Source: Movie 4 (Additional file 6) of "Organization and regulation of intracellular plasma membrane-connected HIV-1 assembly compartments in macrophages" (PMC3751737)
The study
The authors use membrane dyes, fluorescent probes and live imaging in human monocyte-derived macrophages, with or without HIV-1, to study the intracellular plasma membrane-connected compartments (IPMCs) where new virus assembles in these cells. Most earlier work on IPMCs used fixed samples.

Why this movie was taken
It is part of the live description of IPMCs without virus. An uninfected macrophage, about 14 days in culture, was nucleofected to express PH-GFP (green), the pleckstrin homology domain of phospholipase C delta fused to GFP, which binds the lipid PI(4,5)P2, found mainly in the cytoplasmic leaflet of the plasma membrane. It serves here as a live marker for the cell surface and IPMCs. Filming was 24 h after nucleofection, by spinning disc confocal with a 60x oil objective. No drug was added. Single panel, one frame every 10 s, about 27 min; the red clock reads hours:minutes:seconds. The white X and Y axis arrows are 24 µm each.

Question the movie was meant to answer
How do PH-GFP-labelled membranes, at the surface and inside the cell, behave over time in a living uninfected macrophage?

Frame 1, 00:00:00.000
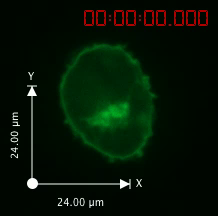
This macrophage keeps part of its plasma membrane folded inside the cell, and PH-GFP marks both the outer surface and these internal folds because it binds PI(4,5)P2 on their cytoplasmic face. At the surface, this lipid helps anchor and regulate the cortical actin that drives ruffles, macropinocytosis and phagocytosis. Newly formed endocytic vesicles usually lose it within a minute or so, so an internal membrane that stays rich in PI(4,5)P2 is behaving like plasma membrane rather than an endosome. In infected macrophages HIV-1 Gag, which also binds PI(4,5)P2, assembles virus at such compartments. With no virus here, the movie asks whether they already exist and how stable or mobile they are.

At the start the cell is rounded in this plane, about 22 by 28 µm, with a continuous labelled cortex bearing short ruffles or microvillus-like projections, mostly along one side. Deep inside lies an irregular, lobed compartment about 11 µm long, brighter than the surface, probably because many folded membranes are packed into each optical volume rather than because each holds more lipid. The cytoplasm is dimmer but still clearly labelled, at roughly half the cortex brightness on this display, so unbound probe or membrane just out of focus also contributes, and a faint internal signal need not mean PI(4,5)P2. No link to the surface is visible in this plane, so continuity remains untested.

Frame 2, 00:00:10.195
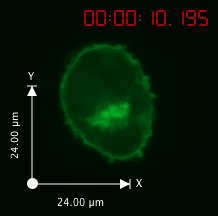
Over these ten seconds the macrophage keeps its overall architecture. The internal compartment holds its place, lobed outline and strong PH-GFP label, and the same ruffles and short projections persist along the cortex with only slight changes in outline, too small to call extension or retraction. The compartment therefore does not behave like a loose cluster of fast-moving vesicles. Transport carriers pulled along microtubules commonly cover several micrometres in this time, so the membranes here are probably held together as one folded structure, or at least tethered as a group.

The steady label says less about lipid turnover. PH-GFP exchanges on and off PI(4,5)P2 within seconds, so the lipid must still be present, but ten seconds is too short to rule out a recently internalised membrane that has not yet lost it. Persistence over minutes would be the stronger evidence for a plasma membrane-like compartment.

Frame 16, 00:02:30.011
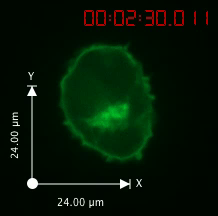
The internal compartment keeps its PI(4,5)P2 for well over two minutes, which strengthens the case that it is plasma membrane-like. PH-GFP stays strong throughout while the lobed mass holds its position and overall shape, with only slight rearrangement of its inner texture. A single wave of endocytic vesicles would probably have lost much of this lipid by now. Either the folds remain continuous with the surface, or local kinases keep making the lipid there; continual replacement by new vesicles is also possible, but fits the fixed architecture less well.

The cortex, by contrast, is slowly remodelling. A low bump near one end of the cell becomes a fine projection about 1 µm long over the second half of the interval, the broad ruffle along the flank becomes more notched, and the opposite side flattens slightly. Local actin assembly and changes in cortical tension probably drive this. No ruffle visibly closes into a macropinosome, and no labelled vesicle visibly leaves or joins the compartment.

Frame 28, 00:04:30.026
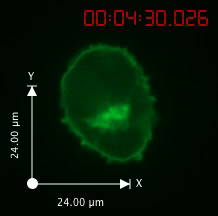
The macrophage keeps turning over its small surface protrusions while its internal PI(4,5)P2-rich compartment stays put, so the two membrane domains differ in dynamics despite sharing this lipid. The fine projection formed earlier shortens to a stub within about 40 seconds, while a low bump on the opposite flank lengthens gradually into a point somewhat under 1 µm long. The nearby cortex also becomes more jagged. On the ruffled flank the short folds change shape, and below them a broad, dim flap begins to spread outward, its edge advancing by up to half a micrometre. This back-and-forth probably reflects local actin assembly and disassembly; the flap's dimness suggests a thin sheet lying partly above or below the plane, and a thin protrusion could also tilt out of the optical section.

PH-GFP remains strong on the compartment, now for four and a half minutes, making one fading cohort of endocytic vesicles still less likely. Its lobes barely shift, suggesting tethering or a supporting scaffold. A faint line runs from the ruffled flank toward the compartment's blunt end. It is slightly brighter than the cytoplasm on both sides, so it is more than the edge of the darker, possibly nuclear region. It could be a membrane fold, or a strip of probe-containing cytoplasm squeezed between two darker regions; it does not establish continuity with the compartment.

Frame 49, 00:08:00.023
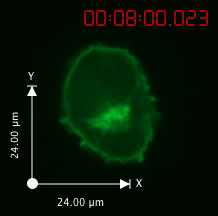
The macrophage draws in one side of its cortex while the PI(4,5)P2-rich compartment stays anchored, so the compartment is not rigidly coupled to that stretch of surface. The smoother flank, opposite the ruffles, moves inward gradually by about 1 µm, most clearly near the end, and its upper part straightens. Local actomyosin tension or loss of adhesion could cause this. Faint PH-GFP haze outside the new edge suggests sloping membrane above or below the plane, so part of the shift may be tilt rather than true retraction.

The ruffled flank does the opposite. Its broad, dim flap spreads about another half micrometre outward and becomes pointed, as an actin-driven ruffle lying partly out of the plane would. Small protrusions keep remodelling too: the point low on the smoother flank lengthens and thickens, and its neighbour becomes a rounded, curled knob, without visibly sealing into a vesicle.

At eight minutes the compartment retains its PH-GFP and lobed shape, with only subtle internal changes, favouring sustained PI(4,5)P2 at a long-lived membrane domain. The faint inward line can now be followed from the ruffled flank all the way to the compartment's blunt end, still slightly brighter than the cytoplasm on both sides. A membrane link is therefore possible, but so is a thin strip of cytoplasm running between two darker regions.

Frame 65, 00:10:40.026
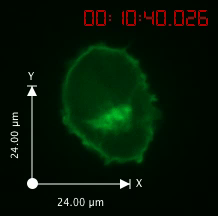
The macrophage takes back protrusions from one flank while building new ones elsewhere, so its surface PI(4,5)P2 membrane is being reshaped locally. The point and the curled knob low on the smoother flank hold for the first minute, then shrink over the next two until they are nearly flush with the cortex. The knob leaves no visible labelled vesicle, so folding back into the surface is more likely than closure into a macropinosome. Between about 9:20 and 10:00 a faint, hair-thin projection emerges at the far end of the cell, and by 10:40 it reaches 1.5 to 2 µm, probably a filopodium or retraction fibre entering the focal plane. The dim flap on the ruffled flank edges slightly further out. Higher up, the smoother flank moves slightly outward, partly undoing its earlier withdrawal, which suggests fluctuating cortical tension or tilt.

The compartment keeps strong PH-GFP past ten minutes, but it is not rigid: its blunt end shifts about half a micrometre toward the ruffled flank and its inner folds rearrange. This suggests flexible membranes held by a tether. The faint inward line still reaches that end from the ruffled flank, but whether it is an open connection is not resolved.

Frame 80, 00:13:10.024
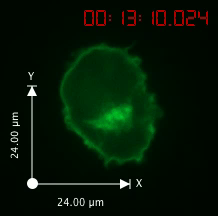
The macrophage is folding its surface on the shoulder next to the ruffled flank, probably through local actin assembly pushing out PI(4,5)P2-rich membrane. Nearly smooth cortex there rises into a small point by about 11:30, thickens over the next minute, and by 13:10 forms a loop about 1.5 µm across around a darker centre. This could be a curled ruffle or an early macropinocytic cup, but it remains at the cell edge and no labelled vesicle is seen moving inward.

Lower on the ruffled flank, a forked projection becomes blunter, while the broad flap below it holds its furthest position, about 1.7 µm beyond the flank's outline at the start of filming. Its rim brightens and sharpens around 12:40, as if the sheet briefly curled into focus. The hair-thin projection lengthens early to roughly 2.5 to 3 µm and persists, with its base becoming clearer. This favours a filopodium, although more of a fibre may simply lie in focus. The smoother flank bulges by somewhat over half a micrometre at its widest part while straightening above, which fits shifting cortical tension or tilt.

Amid this remodelling the compartment keeps its place, outline and strong PH-GFP past thirteen minutes, with no visible exchange with the surface.

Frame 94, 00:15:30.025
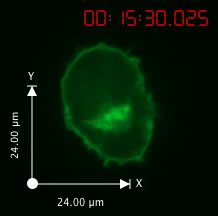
The macrophage collapses the loop on its shoulder without visibly swallowing it, which favours a curled ruffle over a productive macropinocytic cup. The dark centre persists to about 14:00, then fills in by 14:20, leaving a compact, pointed tab by 15:30. In other cells PI(4,5)P2 falls from the membrane as circular ruffles close, and in macrophages the PH probe leaves macropinosomes early [PMC2726762], so the lack of a labelled vesicle, here or after the earlier knob, cannot exclude uptake.

Elsewhere the cortex keeps remodelling. The broad flap on the ruffled flank dims and starts to draw back in the last minute, and the flank beside it becomes smoother, probably as actin-supported folds disassemble or the sheet leaves the plane. The hair-thin projection shortens from nearly 3 µm to under 2 µm, while a small peak of about half a micrometre rises at the far end of the cell. At the opposite end, two projections curve around an open, scalloped recess that has not closed.

The compartment keeps its PH-GFP and position past fifteen minutes, with only a slight narrowing of its blunt half. Its stability through repeated ruffle turnover suggests it does not depend on any one ruffle at this level.

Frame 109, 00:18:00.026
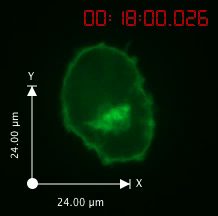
The macrophage is taking down several surface folds without visibly internalising them, so most of this ruffling still looks like reversible shaping of PI(4,5)P2-rich membrane. At the end opposite the hair-thin projection, the longer arm beside the open recess curls back on itself from about 15:40, enclosing a dark pocket under 1 µm wide by 16:30, and then fills in to a bright, compact knob by 17:10. The recess beside it flattens as the other arm sinks into the cortex. The recess therefore did not close as a macropinocytic cup, and no vesicle is seen leaving the curled arm, although a pocket that small could have sealed unnoticed.

The broad flap on the ruffled flank disappears by about 17:30, the shoulder tab shrinks, and the thick fold below it narrows to a small point, probably as supporting actin disassembles. The hair-thin projection, by contrast, lengthens again to nearly 3 µm by about 16:30, swings more upright and shortens to about 2 µm by 18:00, behaving like a flexible filopodium or fibre, with focus possibly contributing.

The compartment keeps strong PH-GFP at eighteen minutes, and its tapered tip, blunt end and centre all hold to within a fraction of a micrometre, so it is undisturbed by the loss of these folds.

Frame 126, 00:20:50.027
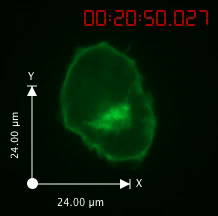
The macrophage pulls its cortex into straighter, more angular stretches while the PI(4,5)P2-rich compartment stays almost unchanged, again separating surface remodelling from the internal membrane. The compact stub beside the former recess holds until about 19:50, then flattens into the cortex over the last minute. Over that same minute a dim, broad flap spreads about 1 µm beyond this end of the cell, probably a ruffle partly out of the plane, so some of the stub's membrane may have joined it or tilted out of focus. The neighbouring flank becomes more finely jagged, and the shoulder tab is nearly flush. Late on, a blunt corner forms near the far-end peak with straighter cortex between them, probably membrane held under tension between local attachments or actin-rich points.

The compartment keeps its outline and strong PH-GFP at nearly twenty-one minutes, favouring sustained lipid supply at a long-lived domain. The faint inward line can still be followed from the notch in the ruffled flank most of the way to its blunt end, brighter than the cytoplasm on either side. A membrane link is possible, but a strip of probe-containing cytoplasm between darker regions could look the same, so continuity remains unproven.

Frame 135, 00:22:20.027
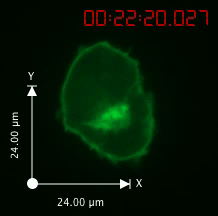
The macrophage tightens much of its in-focus cortex into smoother, straighter arcs, while the internal PI(4,5)P2-rich compartment stays in place. The shoulder sharpens gradually into a corner, and the membrane between it and the notch in the ruffled flank becomes nearly straight, probably under tension between two more firmly held points. The finely jagged flank on the opposite side also loses most of its small folds, suggesting that local actin support has disassembled or that tension has pulled them flat. Ruffling has not stopped, however: the dim, broad flap persists beyond the end opposite the hair-thin projection, and a smaller dim patch sharpens just outside the smoother flank, both probably sheets lying partly out of the plane. A tiny point on the ruffled flank appears at about 21:00 and is gone within a minute. The hair-thin projection shortens to just over 1 µm by 21:50 while its base thickens into a spike, then regrows slightly, which fits a partly retracting filopodium, although its tip may have left focus.

The compartment keeps its strong PH-GFP label and tapered shape past twenty-two minutes. The faint inward line persists from the notch even as the cortex there straightens, so it is probably a lasting structure, but whether it opens into the compartment remains unresolved.

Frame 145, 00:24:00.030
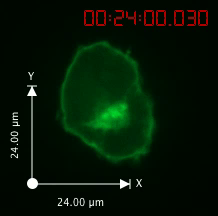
The macrophage keeps its cortex taut and is shortening its last prominent fine protrusion, while the internal PI(4,5)P2-rich compartment keeps its label but begins to shift. The hair-thin projection first regains a little length, to just under 2 µm by about 22:50, then shortens over the last half minute to a stub about 1 µm long with a small knobbed tip. This fits a filopodium or fibre retracting and gathering membrane at its end, although bending out of focus could look similar. At the far end, the blunt corner sharpens gradually as the cortex on both sides straightens, which supports tension between local attachments or actin-rich points. The notch in the ruffled flank becomes shallower, and the flank opposite smooths further.

The faint inward line is clear at 24:00 and curves from near the notch toward the compartment's blunt end. It still borders the darker, possibly nuclear region, so a membrane link remains unproven. The compartment's blunt end draws back about 0.4 µm toward the smoother flank, and its PH-GFP signal rises slightly rather than fading. Flexible folds settling a little deeper into the focal plane could do both. Strong label at twenty-four minutes is what a long-lived plasma membrane-like domain should show.

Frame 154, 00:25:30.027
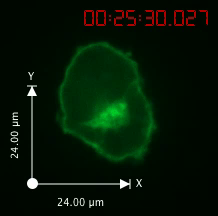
The macrophage flattens out the notch in its ruffled flank while the PI(4,5)P2-rich compartment holds its place. The shoulder of membrane just below the notch draws inward gradually, leaving an almost straight stretch by 25:30, probably because cortical tension is pulling out slack or the actin supporting that fold has disassembled. The opposite flank bulges outward by about 0.3 µm above a shallow new dent, so the cell is shifting shape locally rather than contracting all round.

The knobbed stub of the former hair-thin projection stops shortening. It leans over and thickens against the cortex, as a filopodium losing its stiff actin core might.

The faint inward line still meets the cortex at the vanishing notch as a short spur, but its deeper part becomes harder to follow. It outlasts the notch, yet its link to the compartment remains unproven. The compartment keeps strong PH-GFP past twenty-five minutes, with only subtle internal rearrangement.

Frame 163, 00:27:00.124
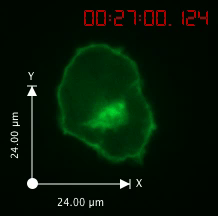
The macrophage's cortex is still remodelling at 27 minutes, and its PI(4,5)P2-rich compartment persists but now moves with the flank beside it. The knobbed stub lifts off the cortex by 26:00. Between then and 26:20 it is lost, and a pointed flap stands about 2 µm closer to the far end. The old protrusion may have folded over, but a small neighbouring peak was already present and may simply have taken its place. The far-end corner flattens, the smoother flank bulges outward by about half a micrometre, and a broad fold at the opposite end sharpens into a spike, probably through local actin assembly and shifting tension.

The notch partly returns, so its flattening was reversible. The spur there becomes clearer and briefly forked, suggesting a membrane fold reaching inward, and a faint trace continues toward the compartment without clearly joining it.

The compartment shifts about 0.3 to 0.4 µm in the same direction as the bulging flank and becomes slightly wider, so flexible folds are probably carried along as cytoplasm flows or tension changes on that side. After 27 minutes its PH-GFP is undiminished, which supports a long-lived, plasma membrane-like domain that exists without HIV-1. Continuity with the surface would need a surface-accessible tracer or three-dimensional imaging.

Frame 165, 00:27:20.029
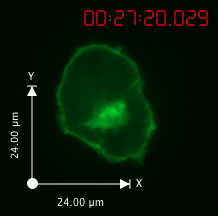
The macrophage changes little over these last twenty seconds. The flap near the far end loses its point and becomes a rounded tuft, and the spike at the opposite end grows broader and blunter. Both fit actin-supported folds relaxing or curling, although a slight tilt out of the optical section could look the same.

The spur at the notch goes from a thin, forked line to a shorter, wider wedge against the cortex, as a flexible membrane fold might. A trace of the faint line still runs inward from it toward the compartment's blunt end, but along the border of the darker, possibly nuclear region, so a link to the surface remains unproven.

The compartment keeps its strong PH-GFP and tapered shape to the end, within about 1 µm of where it began. Its PI(4,5)P2-rich membrane has therefore outlasted many cycles of surface folding, with no visible vesicle exchange in this plane.

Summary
This uninfected macrophage keeps two PI(4,5)P2-rich membrane domains, a mobile outer surface and a long-lived internal compartment, and PH-GFP marks both. At 0:00 a ruffled cortex surrounds a lobed compartment about 11 µm long, brighter than the surface, probably because folded membranes are densely packed there.

The surface keeps remodelling. The largest protrusion is a broad, dim flap that spreads about 1.7 µm beyond the ruffled flank by 12:00 to 13:00 and is gone by about 17:30. A smoother flank draws in by 8:00 and later bulges again. A hair-thin projection appears near 9:30, reaches nearly 3 µm, shortens and regrows, and is lost by 26:20. A curled loop forms on the shoulder by 13:10 and collapses by 15:30; a projection at the opposite end curls up and collapses into a knob by 17:10. From about 18:00 the cortex in this plane smooths into tauter arcs, although dim flaps persist just outside it. Local actin turnover and changing tension probably drive this.

The compartment stays labelled for 27 minutes. It keeps its place to within about 0.7 µm for 21 minutes, then shifts about 0.9 µm toward the smoother flank as that flank bulges, becoming slightly wider and brighter. Newly formed endocytic vesicles usually lose PI(4,5)P2 within about a minute, so the compartment probably either remains continuous with the surface or has its lipid continually renewed.

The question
The movie answers the question partly. It clearly shows different dynamics for this cell in this plane: surface membranes fold, extend and retract over tens of seconds to minutes, while the internal membrane persists and deforms only slightly. Comparing 0:00, 8:00, 15:30, 24:00 and 27:20 shows the lasting compartment, and 13:10 to 17:10 shows clear ruffle turnover. The compartment therefore exists without HIV-1 and outlasts many surface folds. A second uninfected cell filmed in the same study (Movie 5) also keeps a labelled compartment for an hour, although that one shrinks and dims in the plane.

It does not show whether the compartment connects to the surface. No vesicle is seen joining or leaving, but small, fast, out-of-plane or PI(4,5)P2-poor carriers would be missed at one frame per 10 s.

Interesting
1. A faint inward line runs from the ruffled flank toward the compartment for most of the movie, unbroken between about 5:00 and 10:40. It is slightly brighter than the cytoplasm on both sides, so it is not just an edge, but it could be a membrane channel or sheet, or a strip of probe-containing cytoplasm between two darker, possibly nuclear regions. The cell in Movie 5 shows clearer strands from its compartment to the cortex at first. In infected macrophages, connections can be 150–200 nm tubules [PMC2743285] and transient [PMC3726685]. Confidence in an open link here is low. A surface-accessible dye, three-dimensional imaging with a nuclear stain, and correlative electron microscopy would test it.

2. The compartment deforms but never moves more than about 1 µm from where it began, and its late shift follows the neighbouring flank, suggesting flexible folds held by a tether. I am confident of the behaviour and moderately confident of tethering. In other work, a coat that may contain β2 integrins and cytoskeletal linker proteins lies on the equivalent compartments of infected cells [PMC3726685]. Depleting the integrins, or disrupting actin or microtubules while tracking the compartment, would test this.

3. Small surface folds in this plane become sparser after about 18:00, with protruding area falling by roughly half from its peak. Rising tension, reduced actin assembly, light stress or focal drift could explain it; the dim flaps outside the cortex show that ruffling has not stopped. I am moderately confident of the trend but not the cause. Imaging actin in three dimensions, measuring membrane tension and lowering the light dose would separate these.

